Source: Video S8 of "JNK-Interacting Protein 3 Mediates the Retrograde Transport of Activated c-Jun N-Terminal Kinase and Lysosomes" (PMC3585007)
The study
The authors image fluorescently tagged cargo in single sensory axons of the posterior lateral line nerve in intact, living zebrafish, and test what the scaffold protein Jip3 does in axonal transport.

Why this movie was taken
It is a two-colour test of Jip3 and the kinase JNK3 in the same neuron. Both plasmids were injected into zygotes and driven by a neuronal neurod promoter. The proximal part of one axon is filmed at 2 days post-fertilization; genotype is not stated for this movie, presumably wild type. Red should be Jip3-mCherry and green JNK3-mEos (unconverted), with overlap yellow. The two channels were taken one after the other on a confocal microscope, at 2-3 frames per second. The clock is in seconds, 0 to about 131.5. The caption lists three panels (merge, Jip3, JNK3), but the frames seen show one strip, labelled Merge. The yellow arrowhead was added by the authors. The caption gives a 10 µm scale bar, not seen in these frames. In the related Video S1, head is left and anterograde is left to right; probably the same here.

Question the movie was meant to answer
Do Jip3 and JNK3 particles move along the axon together or separately, and in which directions?

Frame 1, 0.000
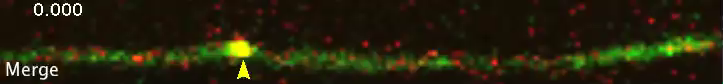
A sensory neuron of the posterior lateral line extends a single long axon through a living two-day zebrafish larva, and we are looking at its proximal stretch, with the cell body probably toward the left. Such an axon depends on microtubule motors: in axons generally, microtubule plus ends point away from the soma, so kinesins carry cargo outward and dynein brings it back. Jip3 is a scaffold known from other work to bind kinesin-1, dynein-associated components and JNK kinases, so it could help load JNK3 onto a motor or simply share a carrier with it. Tagging both proteins in one neuron tests whether they travel together, and which way.

At this moment JNK3 is spread along most of the axon, patchily, as expected if much of the kinase is soluble or on carriers too small to resolve. Jip3 appears as sparser puncta; similar specks off the axon are probably noise, so faint ones deserve little trust. At the arrowhead, both proteins concentrate in one bright body, probably a large or clustered carrier. Sharing a resolution-limited spot does not prove binding, and mEos leaking into the Jip3 channel could contribute. Whether this body is moving or parked cannot be told yet.

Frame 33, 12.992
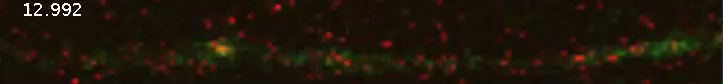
The body carrying both Jip3 and JNK3 creeps toward the probable cell-body side, shifting by roughly its own width in 13 seconds. Its progress is uneven: it barely moves for the first two seconds, advances, nearly stalls between about 6.5 and 8.5 seconds, then moves on. The bend farther along the axon shows no clear matching shift, which favours transport over tissue drift, though a small drift could contribute. If the body is a micron or so across, this is far slower than the roughly 1 µm/s of fast dynein runs in other axons. Dynein may be pulling a large load with pauses or opposing kinesin.

Jip3 and JNK3 stay together throughout, as expected for a shared carrier. Their slight, changing offset lies mostly across the axon, so it probably reflects sequential imaging rather than separation. The final dimming affects the whole axon, suggesting lost focus rather than cargo release. JNK3 elsewhere remains diffuse, and no other punctum can be followed with confidence.

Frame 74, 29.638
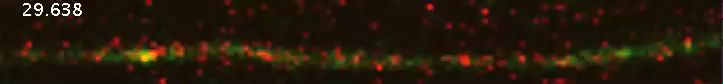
The Jip3 and JNK3 carrier now makes a clear run toward the probable cell body, as expected if dynein has gained the upper hand. It holds position or slips slightly back until about 16 seconds, then covers nearly two of its own widths by 18.7 seconds. It slows, almost stalls between about 21 and 24 seconds, and resumes at a modest pace. The axon's gentle bend stays in place while the body leaves it behind, so drift cannot explain the run. If the body is about a micron wide, its fastest stretch approaches ordinary dynein speeds, so the earlier slow creep was probably one phase of stop-and-go transport. Both proteins make the whole trip together, which strengthens the case for a shared carrier, though not for direct binding.

A second, much fainter Jip3 carrier travels the same way by itself. It enters from the distal axon at about 19.7 seconds and covers roughly nine widths of the large carrier in under seven seconds, about twice the large carrier's fastest pace. It then pauses for about two seconds in the distal half before moving on by 29.6. It is hard to pick from the noise in any single frame but holds one continuous path. No JNK3 above the diffuse level follows it, so Jip3 can apparently move inward with little JNK3.

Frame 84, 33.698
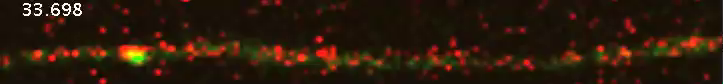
The Jip3 carrier that entered from the distal axon now leaves its pause and runs fast toward the cell body, covering roughly five or six of the large carrier's widths in four seconds. Its steps are nearly even, although it is faint among neighbours around 31.7 seconds. If the large carrier is about a micron wide, this is over 1 µm/s, typical of dynein. No distinct JNK3 spot travels with it, so some Jip3 moves without much JNK3; a small JNK3 load could hide in the diffuse pool.

Meanwhile the Jip3 and JNK3 carrier nearly pauses until about 31 seconds, then creeps the same way by less than half its width. Such different speeds in one axon point to load or motor engagement, not tissue drift. Jip3 sits slightly ahead of JNK3 at the end, probably because the carrier moves between sequential exposures, so this is not evidence of separation.

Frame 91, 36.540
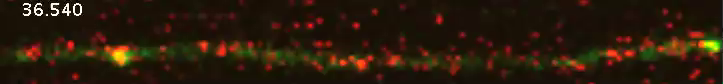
A second large carrier holding both Jip3 and JNK3 enters this stretch from the distal axon, so the arrowhead body is not a one-off. It is absent at 34.9 seconds, lies cut off at the distal edge by 35.7, and is almost fully in view by 36.5. That inward shift suggests transport toward the cell body, presumably by dynein, but under a second of travel is too little to give a reliable speed. JNK3 is as concentrated here as in the first carrier. The Jip3 signal varies, and the patch on its proximal side could be neighbouring puncta.

The first carrier holds still briefly, then advances about half its width in uneven steps, moving most after 35.7 seconds. Both proteins stay with it, and their offset still changes without a trend.

The fast Jip3 punctum keeps moving inward but slows, covering about two more widths before it is lost among the denser Jip3 puncta of the mid-axon near the end. Its path over some 17 seconds, still without a JNK3 body, makes independent inward Jip3 transport fairly secure.

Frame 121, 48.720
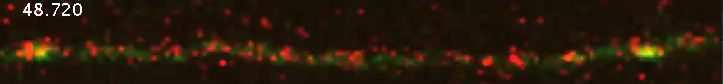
Both large carriers travel toward the probable cell body, but each keeps its own rhythm, so dynein engagement is probably set carrier by carrier. The first now makes its longest unbroken run, covering a little over three of its own widths in 12 seconds without an obvious halt, fastest between about 38.6 and 41.5 seconds. The second, confirming the inward transport suspected earlier, moves about two widths by 38.6, slows by 40.6, then stalls or slips slightly back until about 47 before advancing again. One carrier advancing while the other waits rules out tissue drift as the main cause. The stall could reflect lost dynein engagement, opposing kinesin or a local obstacle.

A separate Jip3 punctum probably enters from the distal axon at about 41 seconds and reaches the stalled carrier by 45 to 46, shortly before it restarts. Whether it joins, or the timing is chance, cannot be told from one case.

JNK3 stays concentrated in both bodies through running and stalling, with Jip3 on or beside it, so stopping brings no visible unloading. Near the end, Jip3 lies ahead of JNK3 at the first carrier, strikingly so at 46.7 seconds. That gap seems too large for the sequential-exposure delay at this speed, so a neighbouring Jip3 punctum probably contributes; separation is not shown.

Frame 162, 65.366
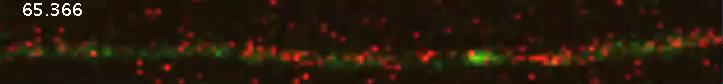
Retrograde traffic now comes as a series of carriers, and the faster one catches the slower. The first carrier, holding both Jip3 and JNK3, leaves this stretch at its proximal end by about 54 seconds. The second recovers from its stall and runs nearly six of its own widths toward the probable cell body by 59 seconds, at an even pace that suggests steady dynein engagement. It then halts again, close to where the fast Jip3 punctum paused at 26 to 28 seconds. A local obstacle could hold both, though two stops may be coincidence.

A third JNK3 carrier enters distally at 56.8 seconds and travels more than twice as fast, slowing as it closes the gap. By 65.4 seconds a single, brighter JNK3 body lies where the second stalled. The two have probably converged; fusion and mere overlap look alike here.

A bright Jip3 body enters overlapping this third carrier but is left behind. By 59.7 seconds it trails by more than a width, and it keeps its own slower inward pace to the end. Jip3 normally sits level with or slightly ahead of JNK3 on inward carriers, so exposure delay cannot explain the lag. Two carriers probably came in together, although one body splitting is possible. Some Jip3 stays on the third carrier, and Jip3 on the second is weak and intermittent.

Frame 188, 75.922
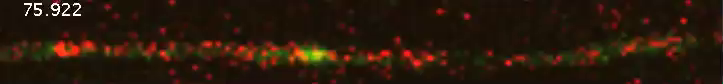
The two converged carriers separate again, so at 65 seconds they were probably overlapping or briefly docked rather than fused. The merged JNK3 body barely moves until 67 seconds, stretches along the axon by 69, and is two bodies by 70.6. The leader runs fast toward the probable cell body, then nearly stops after about 71.5. The follower keeps a steadier pace and closes the gap until they merge into one bright body by 75.9. Which was originally second or third cannot be told. Jip3 is strong on the leader at 70.6 seconds and, by 74.3, on both, so its earlier weakness probably reflected noise more than loss.

The Jip3 body that had entered with the third carrier follows well behind, without a JNK3 body. It slows between about 69 and 74 seconds as it passes the place where the JNK3 carriers had stalled, then picks up. Several inward carriers have now slowed along this short piece of axon, which favours a local obstacle there over chance.

Near the proximal end, a bright Jip3 cluster with little concentrated JNK3 enters at about 73.5 seconds and moves outward at every step, about two widths by 75.9. This is the first sign of outward, presumably kinesin-driven, Jip3 transport.

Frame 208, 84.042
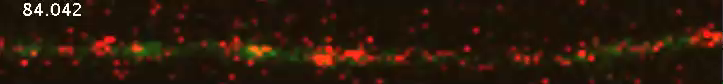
Jip3 now makes a clear outward run. Its bright cluster starts slowly near the proximal end, speeds up after about 77 seconds, then keeps a fairly even pace away from the probable cell body, covering about ten carrier widths by 84 seconds. If a carrier is about a micron wide, this is just over 1 µm/s, as expected for kinesin-1. No concentrated JNK3 travels with it, so leakage of mEos signal cannot explain the cluster, though a small JNK3 load could be hidden.

The cluster passes the converged JNK3 carriers, which separate again by 80 seconds. The leader accelerates toward the cell body while the follower creeps, so the merge was probably another overlap or brief docking. The strong Jip3 on the follower at 82.8 seconds is probably the outward cluster crossing it. Opposite travel at the same place suggests different motors active on separate carriers.

The inward Jip3 body that trails the JNK3 carriers runs on to about 80 seconds and then stalls just distal to them, directly in the outward cluster's path. Another Jip3 patch appears at the distal edge, direction unknown.

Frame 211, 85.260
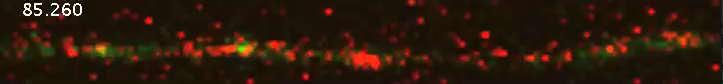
Two Jip3 carriers meet head-on while traffic keeps running both ways. At 84.0 seconds the outward Jip3 cluster and the stalled inward Jip3 body lie about one and a half widths apart. They blur together at 84.4, can be told apart again briefly, and form one large patch by 85.3, when the outward cluster has reached the stalled body's position. The outward one covers about one and a half carrier widths in 1.2 seconds, which still fits kinesin-1; the inward one does not visibly move. No JNK3 body travels with either.

The leading JNK3 carrier runs toward the probable cell body at a similar speed in the opposite direction, while the follower moves at about half that pace, no longer just creeping. Jip3 remains on or beside the follower although the outward cluster is now well past, so this carrier probably holds some Jip3 of its own.

The distal Jip3 patch shifts about one width inward, making it a candidate for retrograde transport, but its changing shape leaves that tentative.

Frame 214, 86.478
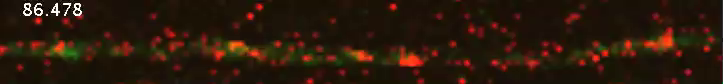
The outward Jip3 carrier passes the stalled Jip3 body and leaves it behind. It advances another one and a half carrier widths or so in 1.2 seconds, still consistent with kinesin-1. Jip3 stretches along the axon at 85.7 seconds, then resolves into a compact leader and a dimmer patch about two widths behind. That patch lies where the inward body had stalled, so the two have probably crossed without the stalled one being carried along. Carriers can therefore pass within this thin axon, probably on different microtubules or sides of a track. The leader carries no concentrated JNK3.

The leading JNK3 carrier runs evenly toward the probable cell body, with Jip3 on or beside it, while the follower has nearly stopped, so its faster pace was brief. Jip3 stays with the follower too.

The distal Jip3 patch creeps inward at every step, by nearly one width in all, and becomes more compact. This strengthens the case for a retrograde carrier, though its JNK3 content is uncertain.

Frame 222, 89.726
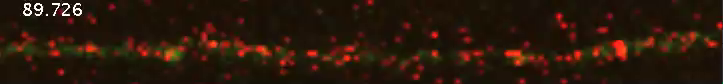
The outward Jip3 carrier now seems to take a little JNK3 with it. It keeps a nearly even pace, advancing about four widths in 3.2 seconds, consistent with sustained kinesin-1 activity, and fades at 87.7 seconds only to reappear on the same track. A faint JNK3 signal follows the same path just behind it, stronger than leak from the Jip3 channel would give, but only around a sixth of that on the inward JNK3 carriers. The slight lag fits the delay between exposures. The patch it passed stays near its original place, so it is not following outward.

Retrograde Jip3 transport becomes convincing in the distal patch. It barely shifts until about 88 seconds, then moves steadily toward the probable cell body, covering roughly two carrier widths overall, as expected once dynein engages. No JNK3 follows it consistently.

The leading JNK3 carrier reaches the proximal end by 88.1 seconds and is then lost, probably having left this stretch. The follower resumes inward travel, quickly then more slowly, so its near-stop was brief; Jip3 beside it is now patchy.

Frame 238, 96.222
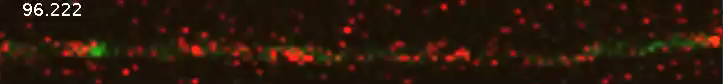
Jip3 carriers moving in opposite directions meet and probably pass, as expected if kinesin and dynein drive separate carriers along the same axon. The outward body and the distal inward patch converge by 90.9 seconds, blur together at 91.8, and are well apart by 93.0. A rebound would look similar, but passing fits the speeds before the meeting.

The outward body keeps a nearly even pace, covering roughly eight carrier widths to reach the distal edge by 96.2 seconds. A faint JNK3 signal continues along the same outward path, though it is harder to separate from the diffuse pool here. The inward patch has covered about four or five widths by 95.0 and slows after the encounter. It never holds a consistent JNK3 body, so Jip3 can travel inward without much visible JNK3.

The remaining JNK3 carrier moves about three widths inward, mostly before 92 seconds, then creeps. JNK3 stays concentrated while Jip3 flickers on and beside it, so lasting separation is not shown. A mid-axon Jip3 patch, near where the inward Jip3 body had stalled, probably moves inward from about 92 seconds, by two to three widths at 96.2.

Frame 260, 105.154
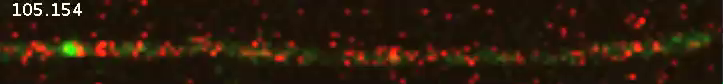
The last large JNK3 carrier shifts from transport to near-stall close to the proximal end, probably because dynein is only intermittently engaged or is opposed by kinesin. It moves inward by roughly one of its own widths by 99.1 seconds, slips back by less than half a width by about 101, then hardly moves until 105. The slip is small enough to be jitter.

JNK3 stays compact on the carrier. Jip3 overlaps it closely at 99.1 and 103.5 seconds, is weak at 100.7 and 102.3, and lies on the distal side at 105.2. Its return at 103.5 fits a shared carrier, but a Jip3 patch fixed at this spot would look the same while the carrier stands still.

Inward Jip3 transport continues without a JNK3 body. The mid-axon patch runs on toward the cell body, covering five or six carrier widths between about 96 and 102 seconds, and is bright at 99.1. Farther out, the Jip3 carrier that met the outward one probably creeps inward too, slowing from about 97 to 101 seconds at the same place where earlier inward carriers slowed. The outward Jip3 body is gone from the distal edge by 97.8 seconds, probably having left this stretch.

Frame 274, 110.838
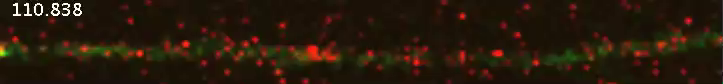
The stalled JNK3 carrier re-engages and runs toward the probable cell body, so its near-stop was a pause, not an end to transport. It covers about four of its own widths in 5.7 seconds, slowly at first and then at a fairly even pace. By 110.8 seconds only its edge remains at the proximal end. If it is about a micron wide, it averages roughly 0.7 µm/s, plausible for dynein with short interruptions.

Jip3 overlaps or abuts this carrier through most of the run, which strengthens the shared-carrier reading. A separate Jip3 patch stays behind at the spot where the carrier had stalled, so part of the Jip3 seen during the stall was probably not aboard. Jip3 could help keep dynein engaged here, but co-transport alone does not show that.

A mid-axon Jip3 patch probably moves inward too, by about two widths from 106 seconds, forming a bright cluster by 110.8, although its shape changes and its neighbours are crowded. No concentrated JNK3 accompanies it; JNK3 elsewhere stays diffuse.

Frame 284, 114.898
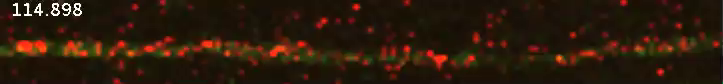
With the last large JNK3 carrier gone past the proximal end by 111.7 seconds, no concentrated JNK3 body remains in this stretch. JNK3 persists as a diffuse, patchy pool, so the soluble or unresolved kinase is still present.

Jip3 now gathers near the proximal end without matching JNK3. A patch touches that edge at 112.1 seconds, only small spots remain at 112.9, and a large bright cluster lies just inside by 113.7. It holds position at 114.1, then appears longer and shifted distally by about half a carrier width at 114.9. This could be another outward Jip3 carrier, since the earlier one also started slowly near here, but the shift is no larger than its change in shape, so kinesin-driven movement is not established.

The mid-axon Jip3 patch ends modestly closer to the cell body, but it wavers back and forth on the way and only sometimes overlaps JNK3. Its inward transport therefore stays tentative. Jip3 also brightens along the proximal half, perhaps through better focus rather than new arrivals.

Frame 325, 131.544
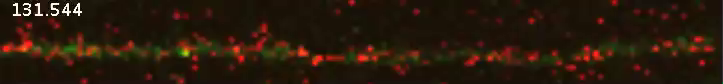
No large JNK3 carrier enters this stretch in the last 17 seconds, so concentrated JNK3 traffic is intermittent while the diffuse pool persists. A small, compact JNK3 spot, with some Jip3 signal, appears in the proximal half at 131.5 seconds but is absent 0.4 seconds earlier, so it may be noise.

The proximal Jip3 cluster probably makes a second outward run. It lies farther from the probable cell body at nearly every step, by about three carrier widths at 120.6 seconds, roughly half the pace of the earlier outward carrier. It passes the Jip3 patch left where the last JNK3 carrier had stalled, so part of the signal could belong to that patch. Crowded, changing Jip3 puncta then prevent a secure track.

Overall, Jip3 and JNK3 visibly travel together on the large inward carriers, consistent with dynein transport, and purified JIP3 can activate dynein-dynactin (PMC9799976). Jip3 also moves inward with no visible JNK3, and once clearly outward with only faint JNK3, so their transport is only partly shared. This co-movement does not show that Jip3 binds JNK3 or is required to move it.

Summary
Sensory axons depend on microtubule motors, generally kinesin outward and dynein inward. In this axon JNK3 lies mostly in a diffuse pool, plus three large carriers that also hold Jip3. The first creeps, pauses and runs toward the probable cell body, with its longest run from 36.5 to 48.7 seconds, and leaves proximally by about 54. A second enters at about 35.7 seconds, stalls, runs and stalls again. A third enters at 56.8 and catches it by 65.4. The two merge and separate twice by 80 seconds, so they probably overlapped or docked briefly rather than fused. One leaves at about 88 seconds; the other nearly stalls around 99–105, then exits by 111.7. No large JNK3 carrier follows.

Jip3 also travels apart from these. One faint punctum runs inward from 19.7 to about 36 seconds. A brighter body enters with the third JNK3 carrier, falls behind it, and stalls from about 80 seconds. A bright cluster runs outward from 73.5 to 96 seconds, passing that stalled body and then a second inward Jip3 carrier near 91–93. Speeds fit dynein and kinesin, but without a scale bar they are estimates.

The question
The movie answers this largely. Jip3 and JNK3 move together on large carriers toward the probable cell body: the arrowhead body carries both at 0 seconds and still does at 36.5, after moving well inward, when a second such carrier enters distally. They also move separately: several Jip3 carriers go inward with no visible JNK3, and the two proteins entering together at 56.8 seconds are on clearly different paths by 59.7. Outward, one secure Jip3 carrier reaches the distal edge by 96.2 seconds with a faint JNK3 signal just behind it, about a sixth of that on inward JNK3 carriers. That exceeds the expected leak between channels, so outward co-transport is probable but weak. A companion movie's caption reports JNK3 particles moving both ways. Binding, dependence on Jip3 and motor identity are not tested, and direction rests on the presumed orientation.

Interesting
First, concentrated JNK3 rides only inward carriers, while the outward carrier holds much less. JNK3 might leave the soma mainly in soluble form or in small loads and return on large organelles. In the same axons, tagged Ret receptor was likewise seen with Jip3 on inward but not outward particles (PMC6718271). The pattern is fairly sure, the meaning not, with one axon and few carriers. Photoconverting JNK3-mEos near the soma or the terminals would reveal each flow, and lysosome markers could identify the carriers.

Second, several inward carriers, both JNK3-rich and Jip3-only, slow or stop along the same short piece of the distal half, where diffuse JNK3 is also dimmest. The outward Jip3 carrier crosses it at full pace. A local obstacle that affects inward carriers more, perhaps a narrowing or a change in the microtubules, could explain this. Elsewhere neighbours run and stall independently, so motor engagement matters too. Confidence is moderate. Mapping pause sites with microtubule, mitochondrial and membrane labels would test it.

Third, a Jip3 patch stays for some 14 seconds where the last JNK3 carrier stalled and left. It may be Jip3 shed there or a fixed structure that caused the stall. One case cannot decide; simultaneous two-colour imaging, with photoconverted Jip3 on the arriving carrier, could.

